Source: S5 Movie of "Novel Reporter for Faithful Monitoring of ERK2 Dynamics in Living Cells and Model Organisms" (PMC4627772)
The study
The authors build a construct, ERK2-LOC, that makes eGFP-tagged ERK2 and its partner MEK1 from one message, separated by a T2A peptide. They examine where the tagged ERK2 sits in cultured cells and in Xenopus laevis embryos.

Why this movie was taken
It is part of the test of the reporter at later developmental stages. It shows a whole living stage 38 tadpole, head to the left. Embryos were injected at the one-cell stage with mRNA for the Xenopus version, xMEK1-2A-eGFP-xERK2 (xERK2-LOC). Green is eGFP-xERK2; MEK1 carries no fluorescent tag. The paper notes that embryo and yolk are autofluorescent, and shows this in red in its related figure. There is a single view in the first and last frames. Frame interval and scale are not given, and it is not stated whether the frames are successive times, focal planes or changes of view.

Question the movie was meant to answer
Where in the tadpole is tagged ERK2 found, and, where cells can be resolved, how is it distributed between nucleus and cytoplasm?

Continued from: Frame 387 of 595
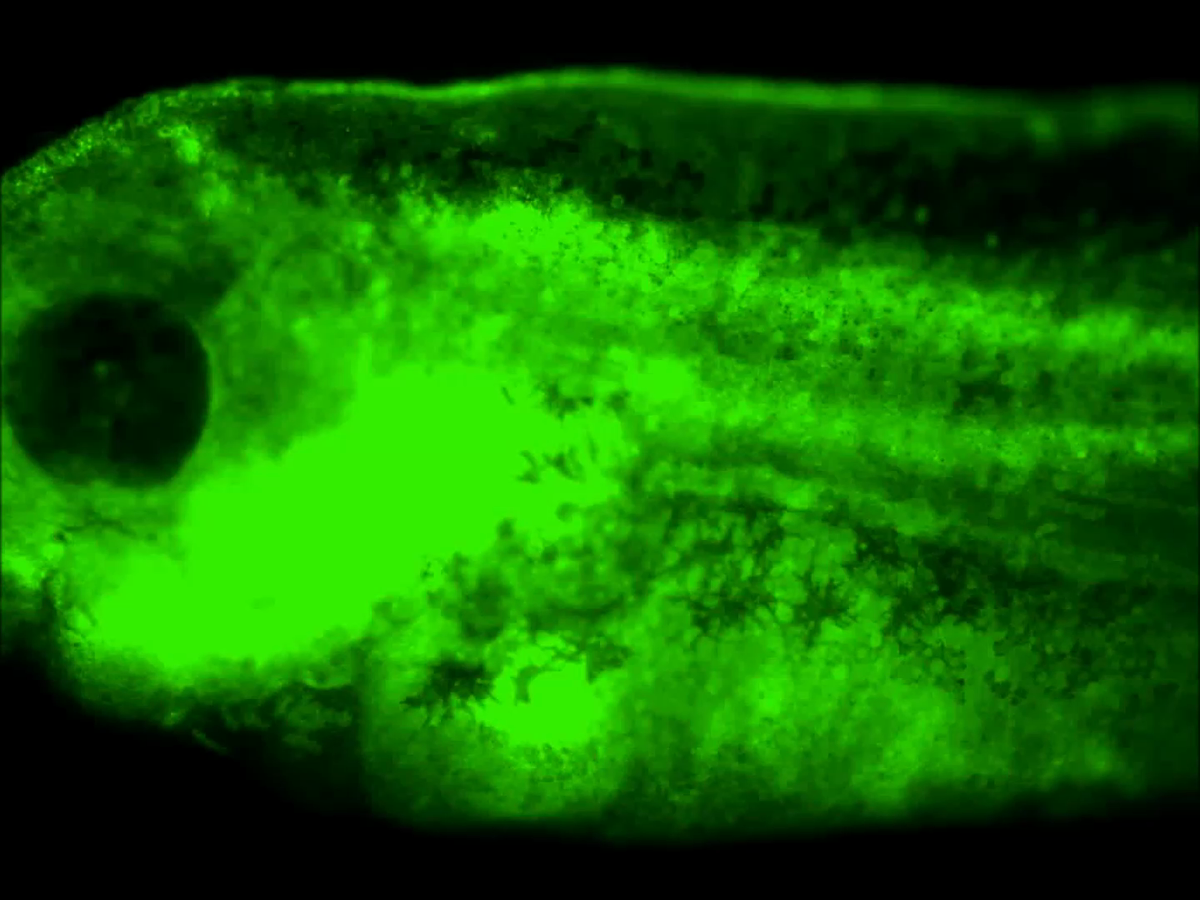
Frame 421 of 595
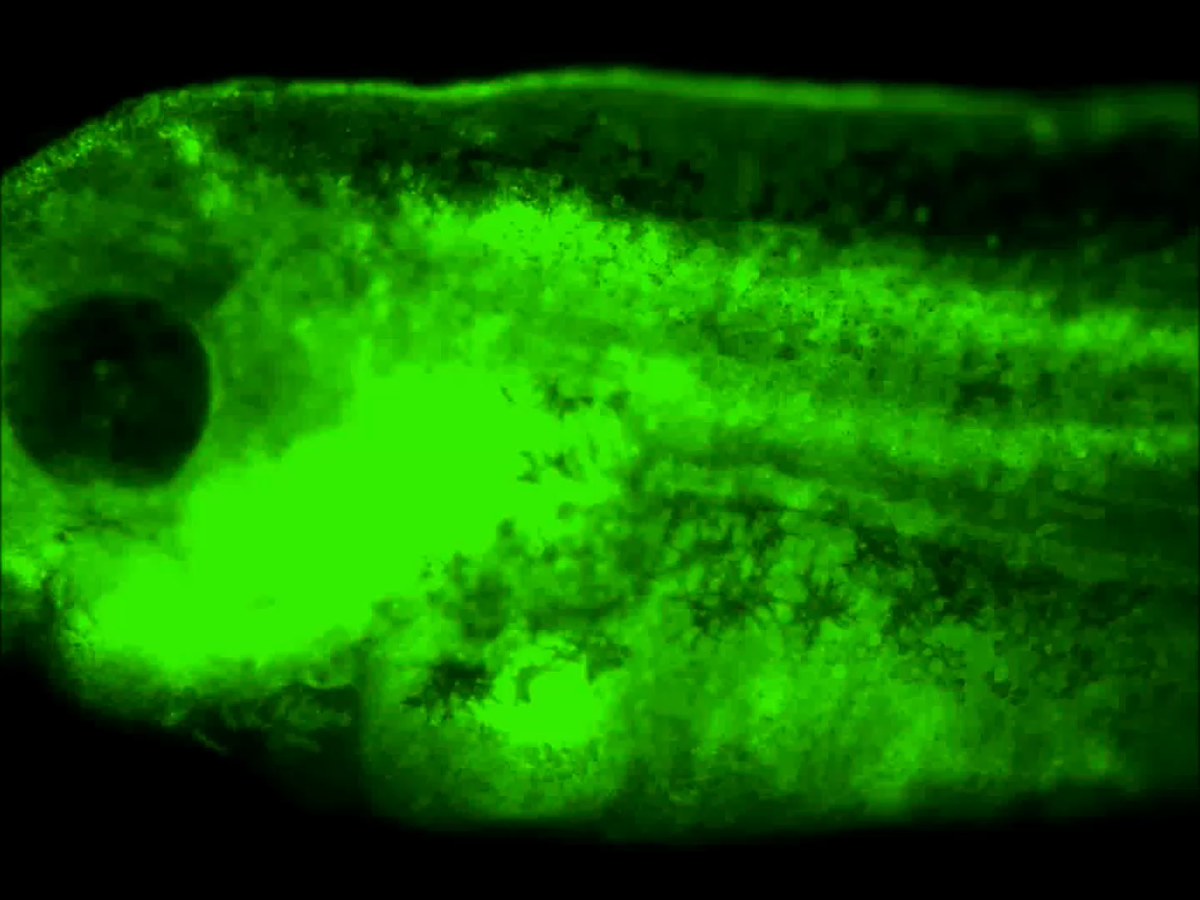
The heart is probably moving on through its cycle, with its glow shifted back toward the head. Beneath the pharynx, the front part of the glow ends brighter and the part behind it slightly dimmer, the opposite of the last change. The bright haze reaching forward of the middle strands is this deeper signal; the strands themselves have not spread. Relaxing or filling heart tissue could bring signal forward this way, and so could the looped tube turning in depth, so the phase stays open.

The curved edge under the pharynx keeps its place and runs back to a rounded corner against the front of the belly. That course fits the lining of the pericardial cavity, although the identity is not tested here.

The outermost strand, belly wall and melanophores hold their places. The eGFP-xERK2 tissue pattern is unchanged, and nuclei remain unresolved.

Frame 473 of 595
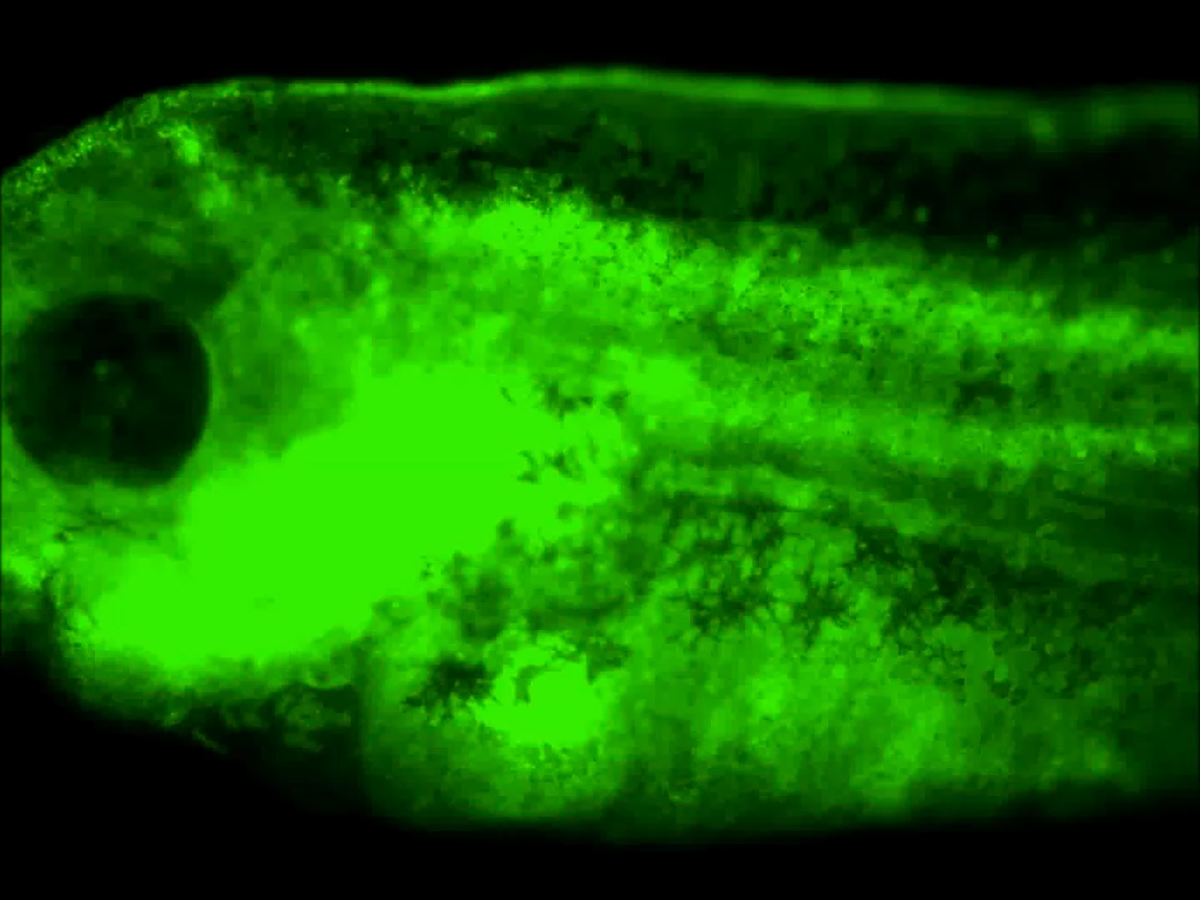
The heart is probably still beating, and the front part of its glow has now dimmed by about a fifth. Beneath the pharynx, signal nearest the head falls, recovers partly and falls again, leaving a darker gap between the forward and middle strands. Some signal returns behind that gap, close under the pharynx, while the lowest part of the glow also dims. Heart tissue drawing back toward the belly or turning deeper would explain this, but neither systole nor diastole can be named.

The middle strands look compact because the glow in front of them has gone, not because they have gathered. The small dark centre among them is too faint and too coarsely recorded to be read as a lumen. The curved edge under the pharynx holds its place through the change, so it does not appear to be pulled by the beat.

The outermost strand, belly wall and melanophores stay put. The eGFP-xERK2 tissue pattern is unchanged, and nuclei remain unresolved.

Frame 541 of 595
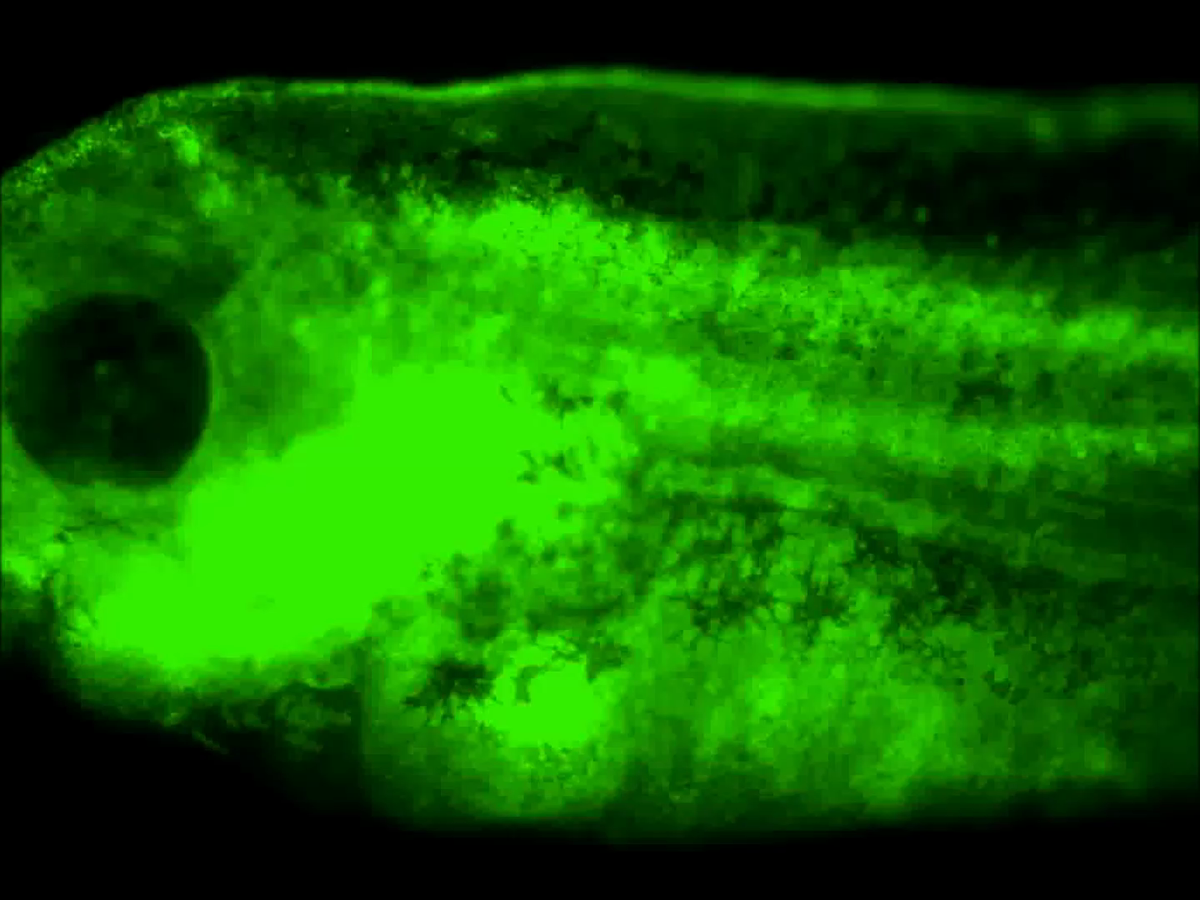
The heart is probably still cycling, although it ends this interval close to where it began. Beneath the pharynx, the glow toward the belly brightens, then dims as the part nearer the head recovers, and then brightens again as the front falls back. The net result is only a slightly stronger glow behind and below the middle strands. Similar end states with a swing between them fit a rhythmically moving chamber and show why widely spaced samples can make a beating heart look almost still.

The middle strands and the curved edge under the pharynx keep their places. The strands look hazier partly because the glow behind them is stronger and partly because such faint detail is smoothed by compression, so their fine shape says nothing about the heart wall. The outermost strand and melanophores hold still.

eGFP-xERK2 signal stays strong in the pharyngeal region, axial trunk and belly, with no visible redistribution between tissues. Nuclei remain unresolved, so a steady tissue pattern does not show that the kinase is inactive or cytoplasmic.

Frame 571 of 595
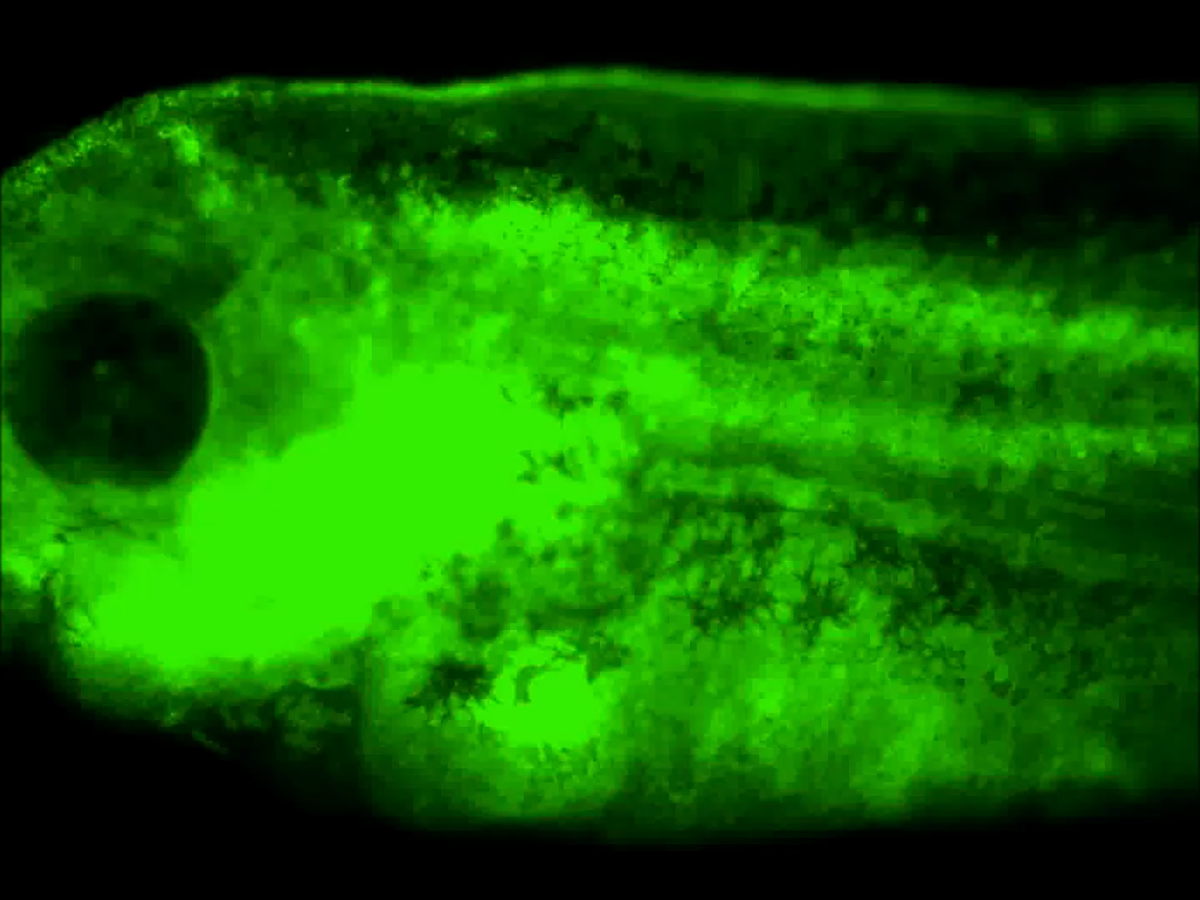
The heart shows its smallest net change yet. Beneath the pharynx, the part of the glow nearest the head dims slightly while the part behind it, toward the belly, holds or gains a little; the strands, curved edge, belly wall and melanophores keep their places. The change is confined to the same spot as the larger swings and exceeds that in still tissue nearby, so slight heart movement is more likely than noise. The samples may have caught a beating heart at similar phases, or it may have moved little. The phase is unreadable.

eGFP-xERK2 remains strong in the same tissues. Injected mRNA is expected to decline over days, so much of this signal is probably long-lived protein. Before feeding, the embryo divides mainly by partitioning yolk-fed cytoplasm, which limits dilution. Nuclei remain unresolved.

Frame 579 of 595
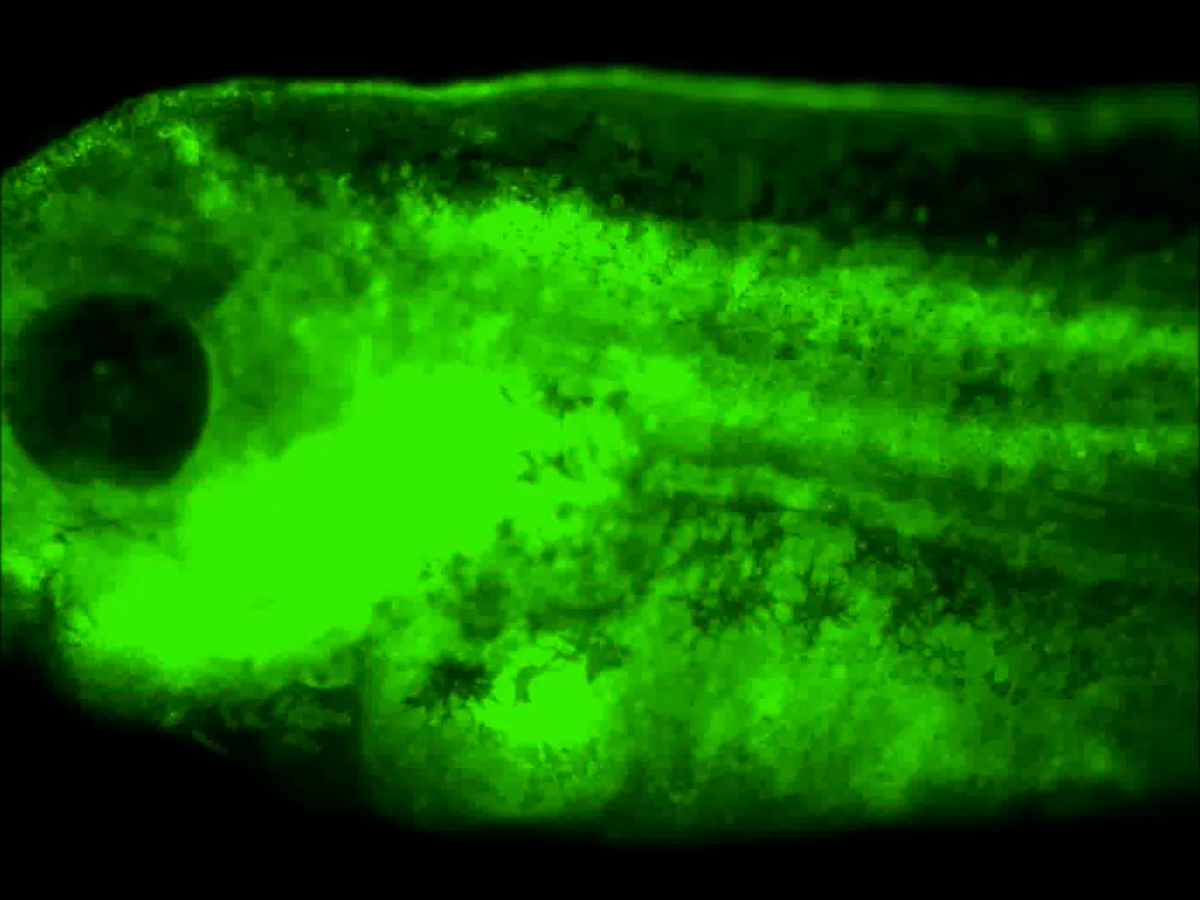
The heart has probably moved again, and in one step. Beneath the pharynx, the front part of the glow brightens while the part behind it, toward the belly, dims, so the signal shifts toward the head as it has several times before. Belly wall, melanophores and eye hold still. This is one of the larger changes seen and comes straight after the smallest, so the quiet interval did not mean that the heart had stopped. Filling of a chamber nearer the head, rocking of the whole heart or rotation of the looped tube through focus would look alike, so I assign no phase.

The middle strands look flatter and better separated because the glow behind them has dimmed; they have not parted. The curved edge under the pharynx stays in place.

eGFP-xERK2 keeps its pattern in the pharyngeal region, trunk and belly. Such a local, reversible change fits tissue motion better than kinase relocation, and nuclei remain unresolved.

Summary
The stage 38 tadpole still carries protein that probably came from mRNA injected at the one-cell stage; long-lived protein and little dilution by growth probably sustain the signal. From frame 61 to 579, eGFP-xERK2 signal stays in the same tissues at nearly constant brightness: saturated in the pharyngeal region, in bands along the axial trunk, and over the yolk-rich belly, where autofluorescence probably contributes.

The one clear event is movement beneath the pharynx, where the heart should lie. A soft glow swings between the side nearer the head (brighter at 121, 211, 421 and 579) and the side toward the belly (brighter at 141, 387, 473 and 571), usually gaining on one side while losing on the other. Its states between 210 and 254 recur in the same order between 280 and 324. The folded strands over it, the curved edge, eye, melanophores and belly wall stay in place, so the strands' apparent merging and parting comes from the changing glow behind them. A beating heart is the likely cause, and the frames are therefore probably successive times of one view. Neither phase nor rate can be given, because the real interval is unknown and beats may fall between pictures.

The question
The movie answers it partly. Every sampled frame shows signal through head, trunk and belly, fitting wide inheritance and persistence of tagged ERK2. It is strongest in the pharyngeal region, but saturation, tissue thickness and pigment prevent brightness from ranking tissues. Autofluorescence is not separated here, so the belly signal and the faint signal in the probable heart are uncertain.

The nuclear–cytoplasmic part is not answered. The opening card gives a widefield microscope with a low-power objective (4x/0.13 NA), and no frame resolves nuclei, whereas the paper's confocal movie of a stage 12 embryo shows bright nuclei in some cells. The steady tissue pattern therefore says nothing about ERK2 activation. MEK1 is untagged, so its presence and its role in holding ERK2 cannot be judged either.

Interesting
1. The probable heart moves in a tadpole made to carry extra MEK1 and ERK2, suggesting that the reporter permits a beating heart. I am confident of local, repeated movement, fairly confident that it is the heart, and not able to judge normal function. Timed high-speed imaging, compared with uninjected siblings, would give rate and rhythm.

2. The pharyngeal region is much brighter than most of the trunk. Its cells might retain more tagged protein, or it may simply be thick or autofluorescent tissue. I am confident of the brightness, not its cause. Unsaturated optical sections, with uninjected and eGFP-only controls, would separate these explanations.

3. Fine bright points speckle the top of the head. They could be individual skin cells, secretory granules or autofluorescent material, so surface tissue may be the best place to resolve nuclei. Confidence in their identity is low. Confocal imaging with nuclear and cell-type markers, then a MEK inhibitor, would test whether they contain eGFP-xERK2 and whether its location responds.

